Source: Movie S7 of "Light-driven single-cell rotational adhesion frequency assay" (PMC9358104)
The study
The authors develop an optical method to measure how single cells adhere to a surface under sideways (shear) force. A 785 nm laser is used to trap a cell, and a 532 nm laser heats a light-absorbing, gold-coated glass substrate beside it, with the aim of turning the cell out of plane near the substrate.

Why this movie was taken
To try the method on organisms from clinical fluids, which differ in size and shape. Printed labels name the sample: the first usable frame reads "Urinary E. Coli (Human urine)", the last "Blood Neutrophil (Human Blood)"; other samples may appear in between. Urine was left to settle and its upper part injected into a microfluidic chip; neutrophils were separated from blood by density centrifugation. These are optical microscope images (×100 oil objective, colour camera), one panel at a time; no fluorescent marker is mentioned. Scale bar 5 µm. A clock is printed, but its units are not stated and it may restart with each sample.

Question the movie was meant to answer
How do individual organisms in clinical samples behave when the lasers are applied to them?

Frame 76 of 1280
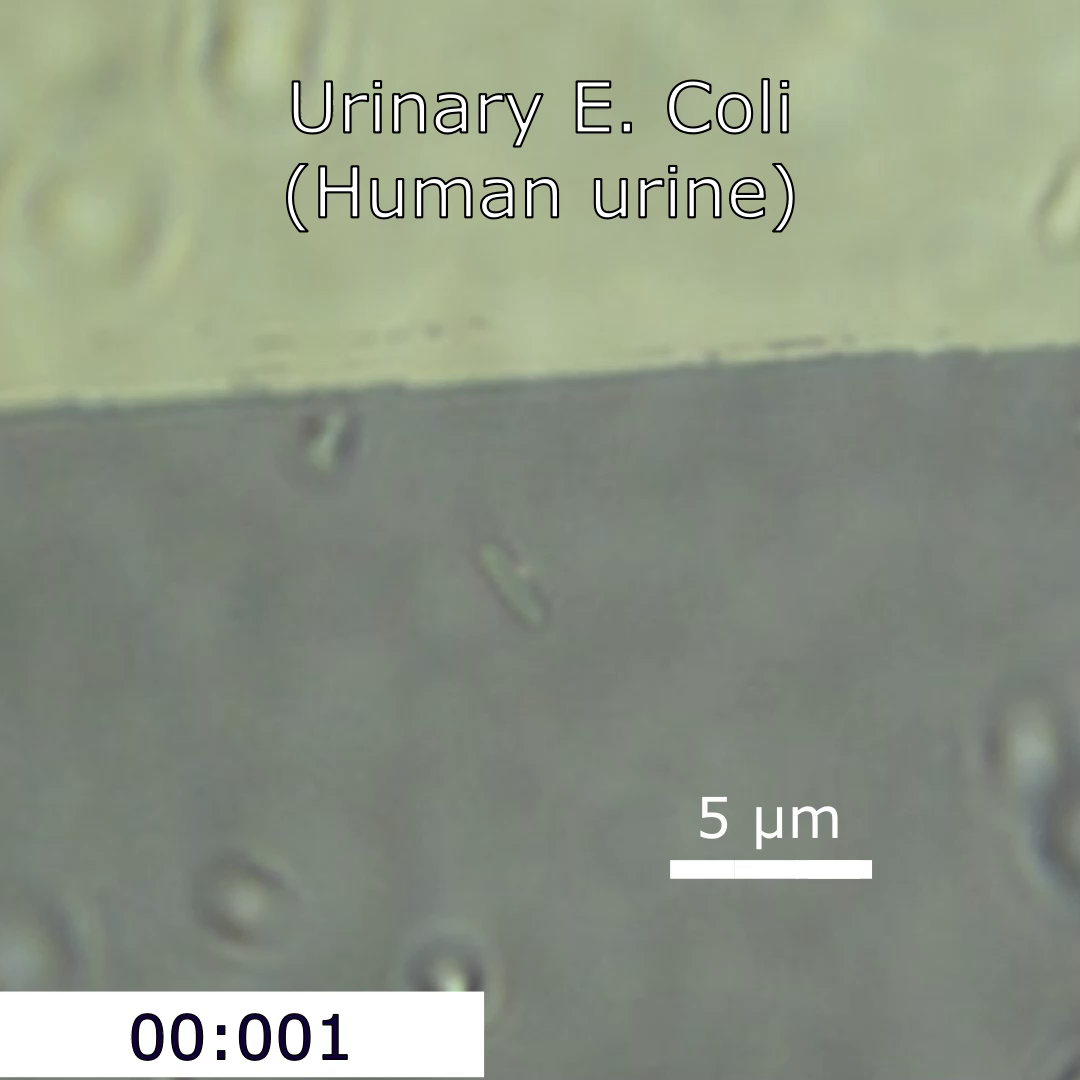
The system is a single urinary *E. coli* cell beside a solid surface. The rod in sharp focus, about 2.5-3 µm long and under 1 µm wide, fits that label, its shape held by a stiff peptidoglycan wall under turgor. In work on urinary strains, hair-like fimbriae, such as type 1 fimbriae tipped with the adhesin FimH, grip mannose-bearing surfaces and help the bacteria resist being washed out by urine. Flagella can drive swimming. Neither structure can be resolved here, and a bare gold or glass surface would be held mostly by less specific contacts.

The experiment will trap one cell and heat the gold-coated substrate, to learn whether a rod can be turned out of plane so that different parts of its envelope meet the surface. The straight border probably separates gold-coated from uncoated glass, the darker side perhaps being the gold.

At this moment the rod lies nearly flat, with its full length in focus, a short way from that border. A small bright point touches its flank near mid-length. It could be the laser focus, as companion movies of this study show a similar point standing alone in open fluid before a cell is caught, but one frame cannot show whether the cell is attached, drifting or trapped. Blurred bodies around it are probably other bacteria or urine particles at different heights, some perhaps rods seen tilted or end-on.

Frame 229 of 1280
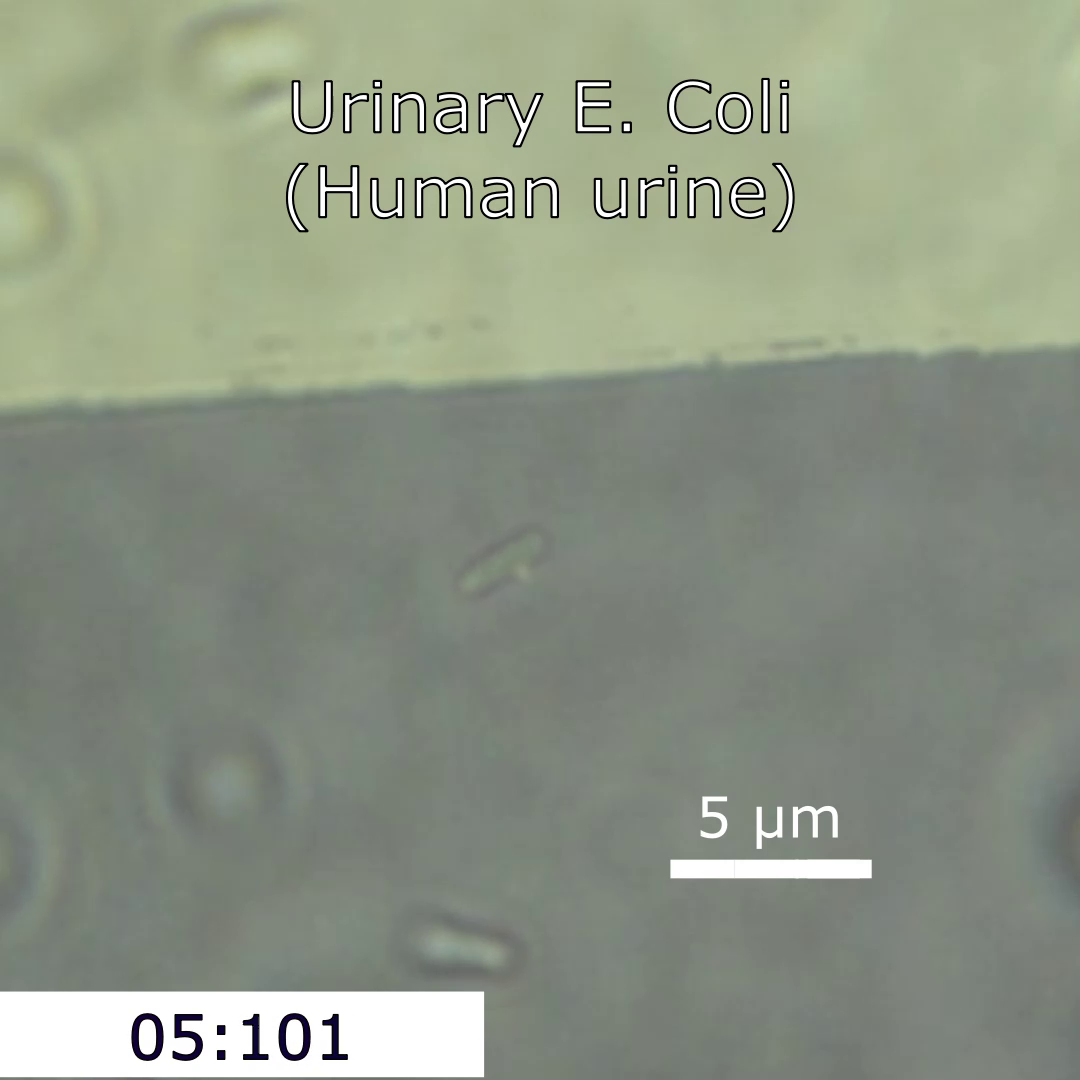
The *E. coli* is swivelling in the plane of the surface around the small bright point on its flank. The rod turns clockwise by roughly 100°, slowly at first and fastest mid-interval, then swings back slightly. The point stays fixed in the field to about 0.1 µm, yet the rod slides along it: the point lies near mid-length at first, close to one pole as the rod passes upright, and nearer the middle again by the end, a slide of about 1 µm each way.

A stationary point that the cell can slide along fits the laser focus better than an adhesive patch or debris carried on the envelope. The cell is therefore probably held loosely in the trap, against or just above the surface, rather than tethered by one small contact. Thermal motion, heat-driven flow, optical torque or flagellar torque could each turn it, and the small reversal does not favour steady driving.

The cell still lies flat at full length, so it has not stood up along the beam. Spinning about its own long axis cannot be excluded, because a smooth, even rod looks the same at every roll angle.

Neighbouring rods also change angle and tilt, one staying in roughly the same place, so reorientation is not unique to this cell. A rod near the border had left its position by the next view, carried or swimming.

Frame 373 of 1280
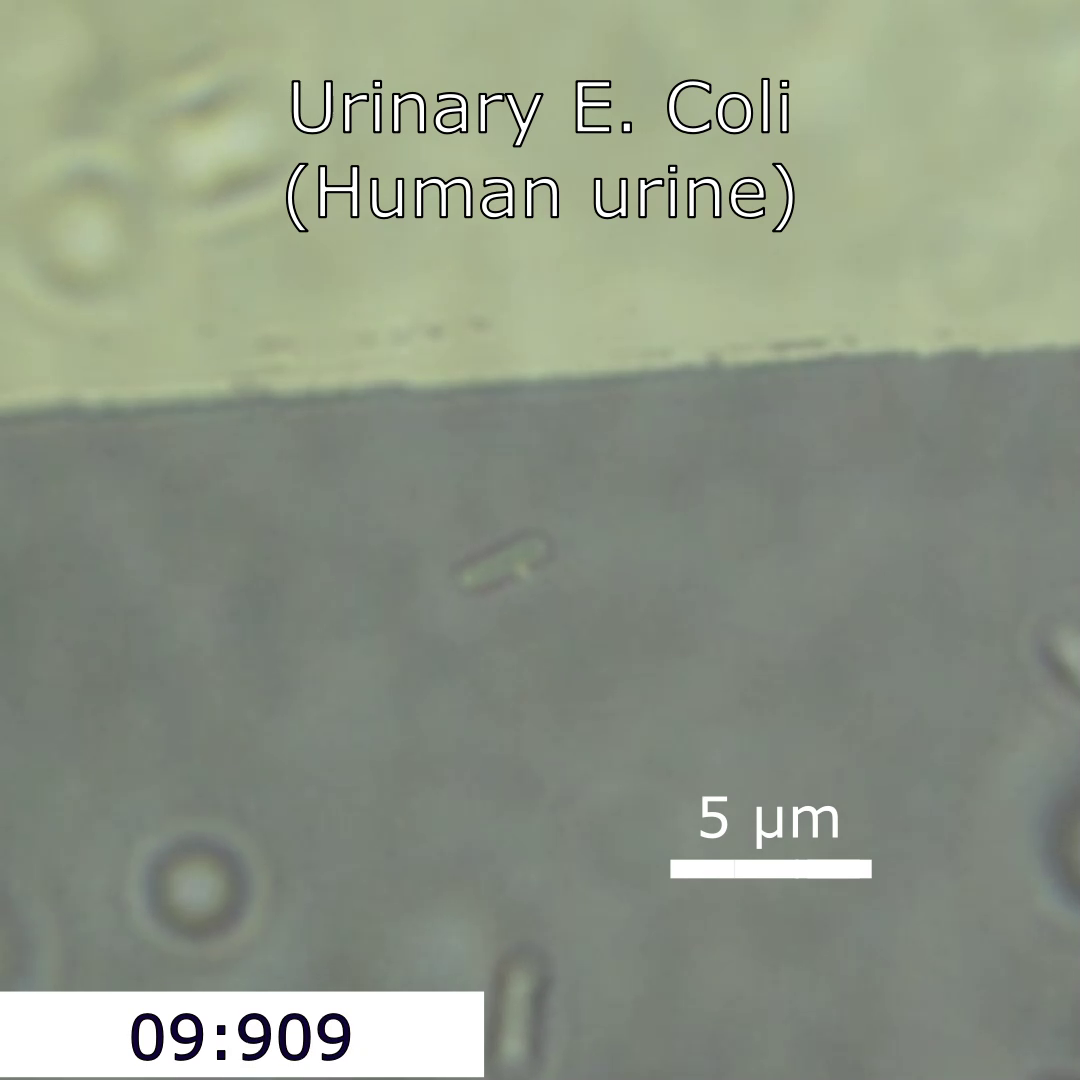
The *E. coli* is now held in a narrower range of angles: it rocks back and forth by roughly 20-25° around the bright point on its flank instead of swinging through the wide arc seen earlier. It turns flatter, swings back, then flattens partly again, with no net turn. Both poles stay in focus, so the cell has not tilted up, though a spin about its long axis would leave this smooth rod looking unchanged.

The neighbours show what less restrained cells do. One rod passes through many angles and briefly foreshortens as it tips, probably by thermal tumbling, while the round out-of-focus body, perhaps a rod end-on, drifts several micrometres. In the same fluid the focal cell barely shifts, so something anchors it.

The stationary point still sits against the cell, nearer the middle than either pole, and the rod no longer slides far along it. Confinement at the presumed laser focus is the simplest explanation, with thermal motion rocking the rod inside the trap; a second, weak contact with the surface could narrow the range too. Steady in-plane turning by flagella or by the laser now looks unlikely.

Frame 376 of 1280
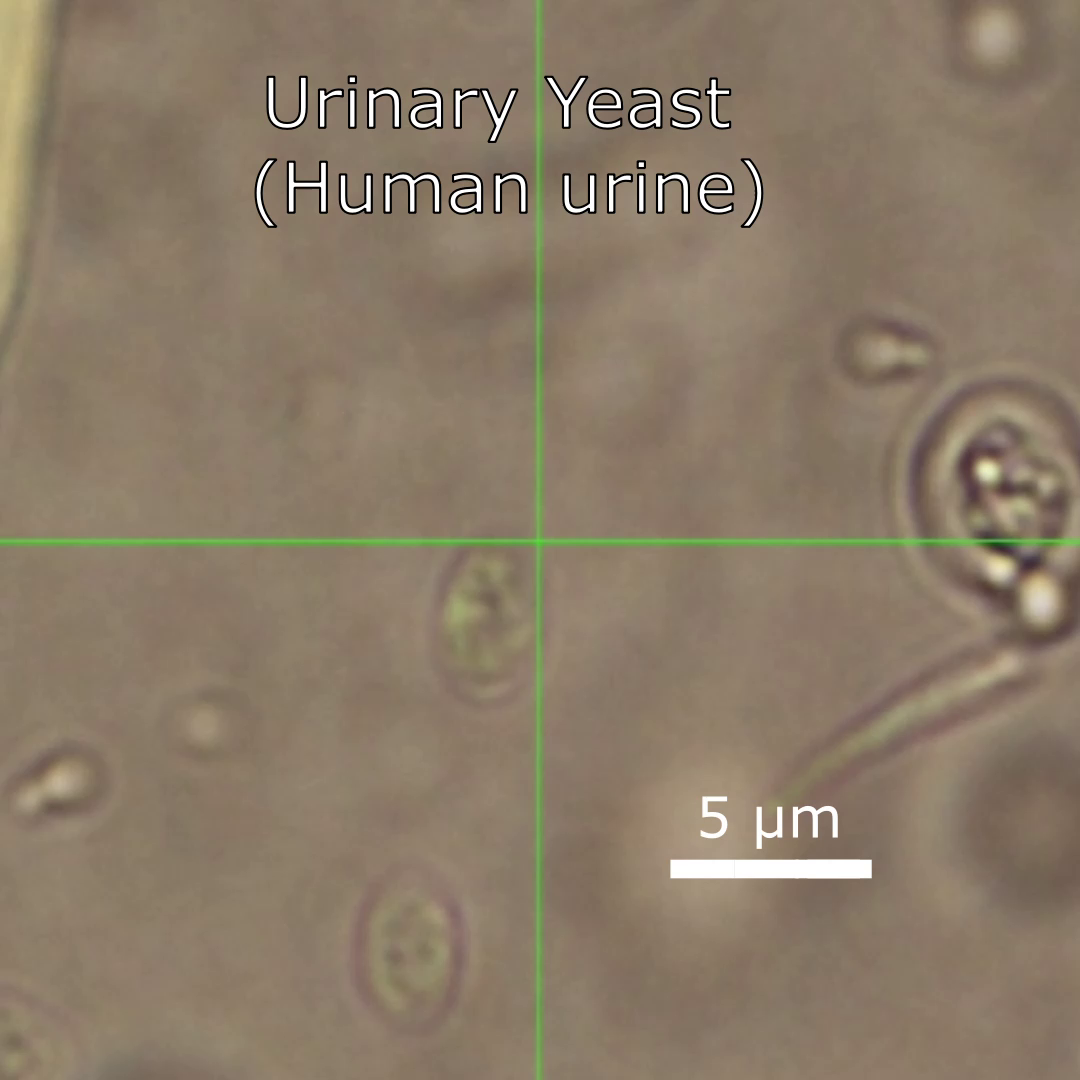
The movie has cut to a different sample, urinary yeast, so the *E. coli* sequence ended without showing an out-of-plane turn in the moments examined. The oval cells, about 4 µm by 2.5 µm, fit yeast: a rigid wall of glucan, chitin and mannoprotein holds the shape, while their grainy interiors probably contain vacuoles, lipid droplets and other organelles. The mannoproteins include adhesins in *Candida*, the usual urinary yeast, but the species is not given here.

A larger rounded cell with a coarse, refractile interior may be an older or stressed yeast, or a host cell. The tapering filament beside it, at least 6 µm long and about 1 µm wide, could be a yeast outgrowth, but it is thin for a *Candida* germ tube and could be an elongated bacterium.

The oval near the crosshair is the likely target. Its oval outline suggests it lies on its side, giving a reference for later turning; trapping and adhesion cannot yet be judged.

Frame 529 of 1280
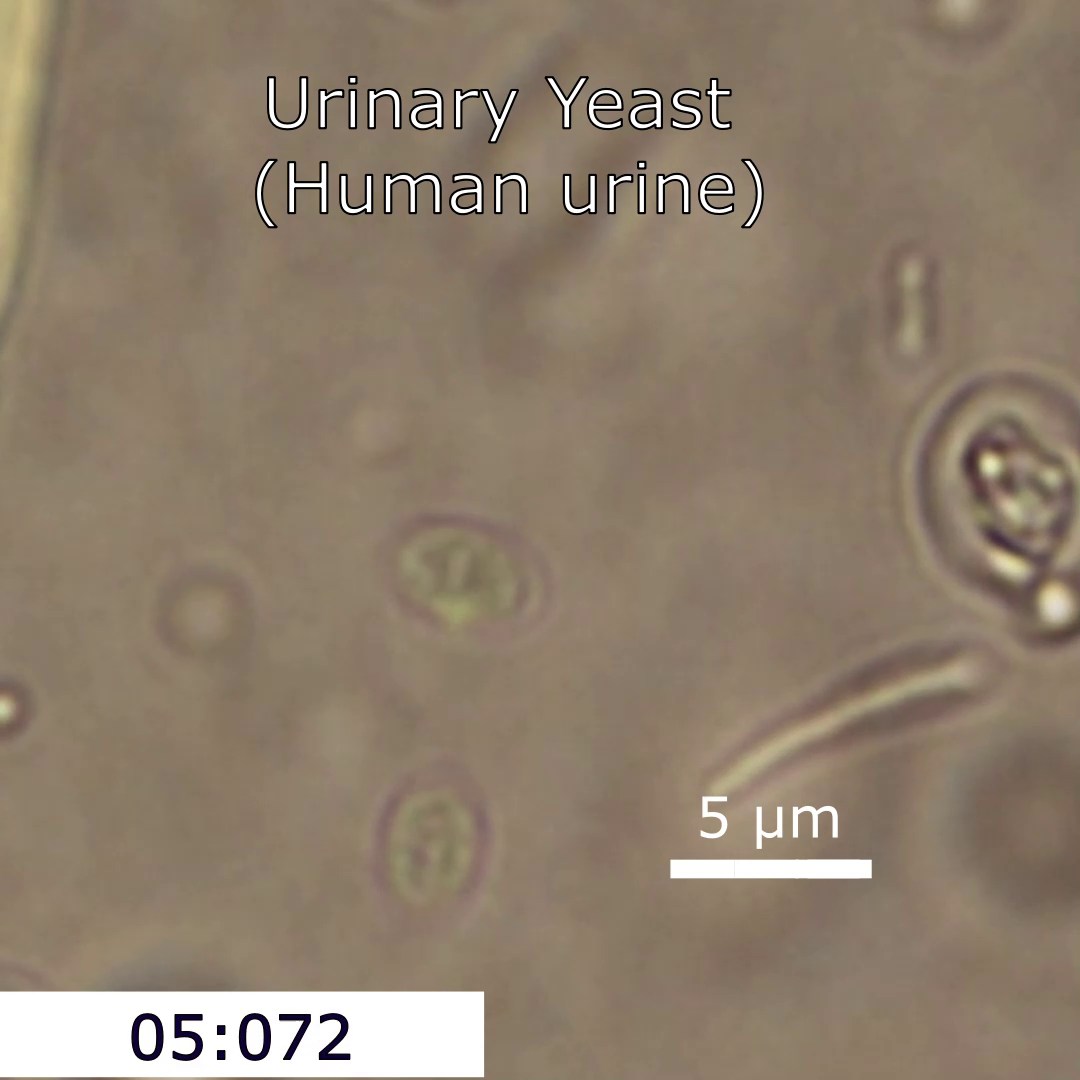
The target yeast is probably rolling about its own long axis while it also swings in plane. Its oval outline hardly changes, but its granules keep rearranging: within about 0.1-0.3 clock units the interior differs clearly from before, however it is lined up, while the neighbouring yeast keeps nearly the same granule pattern. A rigid-walled, elongated cell that rolls lengthwise would look like this, and a companion movie labelled as rotating yeast shows the same steady outline around a changing interior. Cytoplasmic streaming is unlikely to move so much so fast.

In plane, the cell turns counterclockwise by about 60-75°. It barely turns at first, swings fastest at roughly 1.5-3 s if the clock is in seconds, then stays nearly crosswise. A stationary bright patch, probably the laser focus, lies against its flank from about 01:5, and the centre shifts only about 1.5 µm around it, as expected of a trapped cell.

A yeast has no flagella, so outside torque turned it. In this group's method, both beams meet at one point and flow along the heated substrate spins a trapped cell out of plane (PMC10189788); that fits here, though the movie does not show the flow. The neighbour drifts about 2.5 µm but keeps its lengthwise orientation.

The filament separates by about another micrometre from the large rounded cell, weakening the idea that it is that cell's outgrowth; a filamentous bacterium fits better.

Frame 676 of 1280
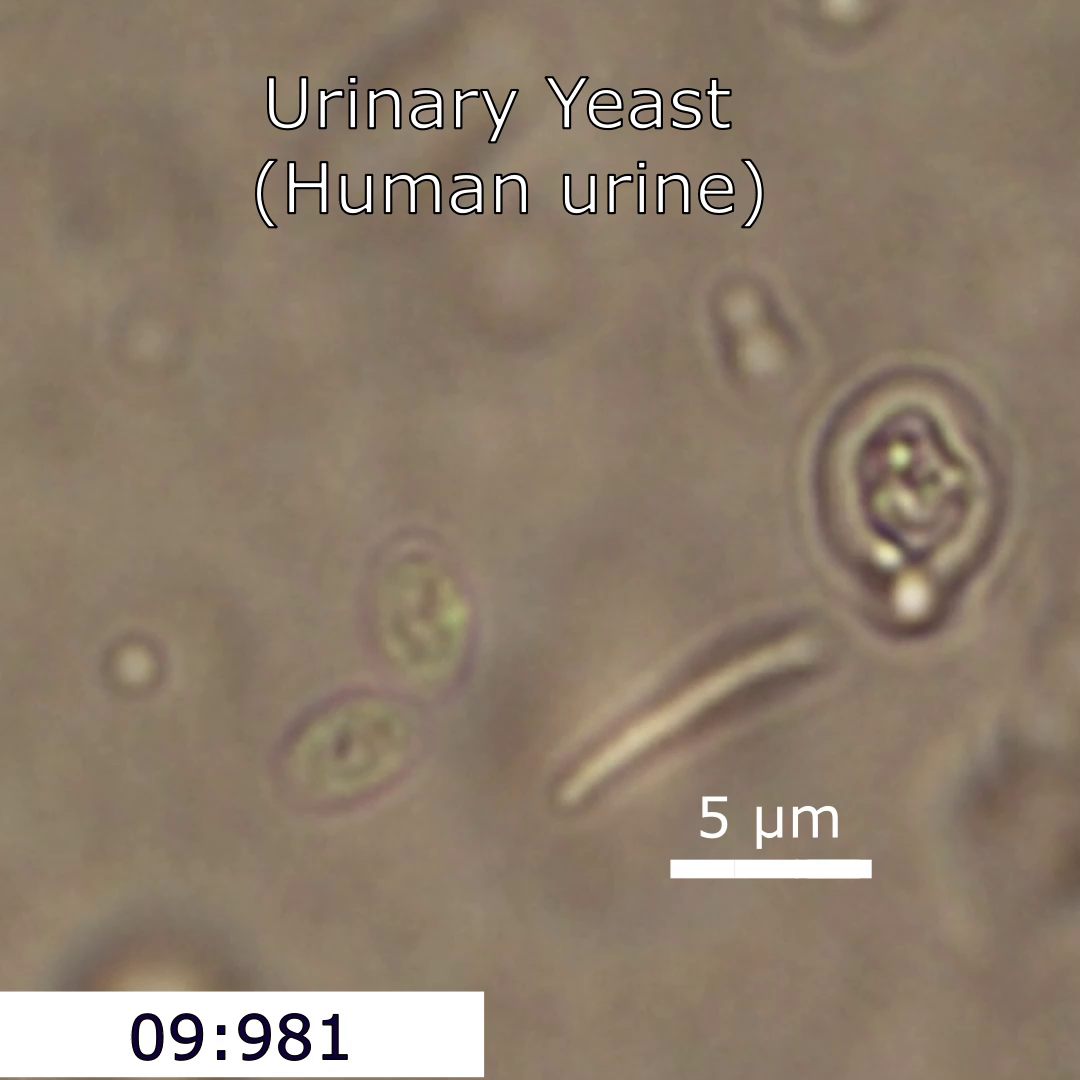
The target yeast rolls out of plane about its long axis, roughly once every 0.8 clock units, while its oval outline stays almost unchanged. During the crosswise pause, the same granule patterns come back in the same order about 0.8 later, for example around 05:5 and again at 06:3. A repeat like this marks whole-cell rotation rather than organelle movement or focus drift; the neighbouring yeast shows no such repeat. If the clock is in seconds this is about 1.2 turns per second, close to the 1 Hz reported for this method with yeast (PMC10189788). Such steady rolling argues against firm adhesion at this stage.

A slower in-plane swing is added to it. The cell pauses near crosswise until about 06:7, swings roughly 45-50° by 07:6, then turns more slowly to just past upright, about 100-120° counterclockwise in total. The bright patch keeps its place in the field and against the flank, so the cell is pivoting around the presumed laser focus. The border between the surfaces leaves the view while the target stays put, which also supports trapping.

The neighbouring yeast turns the opposite way by about 50-60° and closes from roughly 7 to under 4 µm, nearly touching the target. Heat-driven flow or optical attraction could draw it in; stage motion and chance drift remain possible.

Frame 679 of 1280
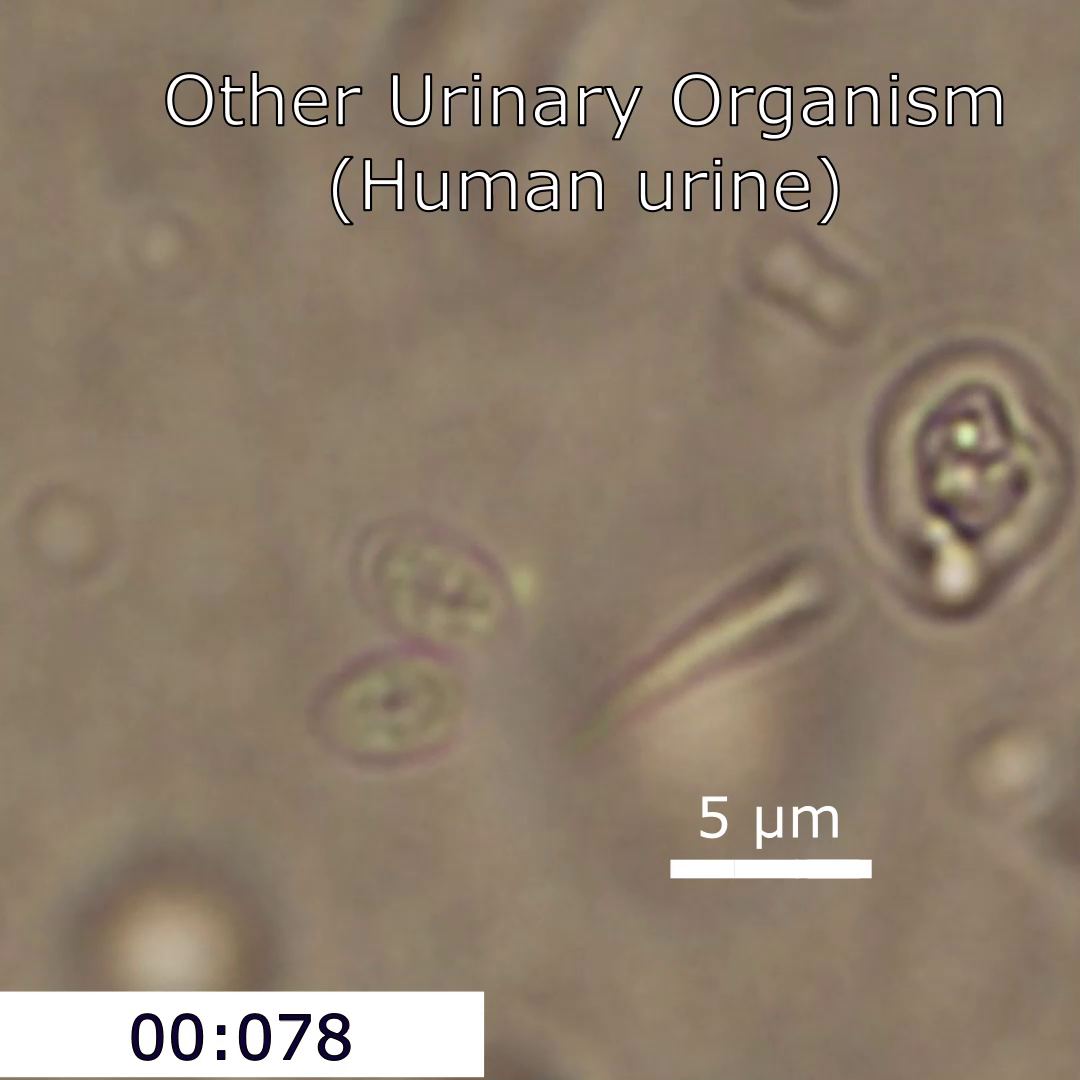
The movie starts a new sequence, "Other Urinary Organism", but the same yeasts, filament and large granular cell are still here, so the field is the same after a gap of unknown length. The label leaves the target unnamed; a review by the same group calls these organisms hard to identify (PMC10189788). The filament is the likeliest candidate, though the large cell is possible.

The filament, still about 7 µm long, now seems tilted: its end nearest the yeasts fades out of focus while the other end stays clearer. That could be an early out-of-plane turn, or simply free tumbling.

The rolling yeast has come off the presumed laser focus. The bright patch and the large cell have shifted together by about 1.5-2 µm, probably from reframing, but the yeast has not kept up, and the patch now sits just outside its rim, so it was not part of the cell. The yeast lies obliquely. It and its neighbour have closed to about 3.3 µm between centres and meet at their rims, perhaps held by wall contact or just pushed together.

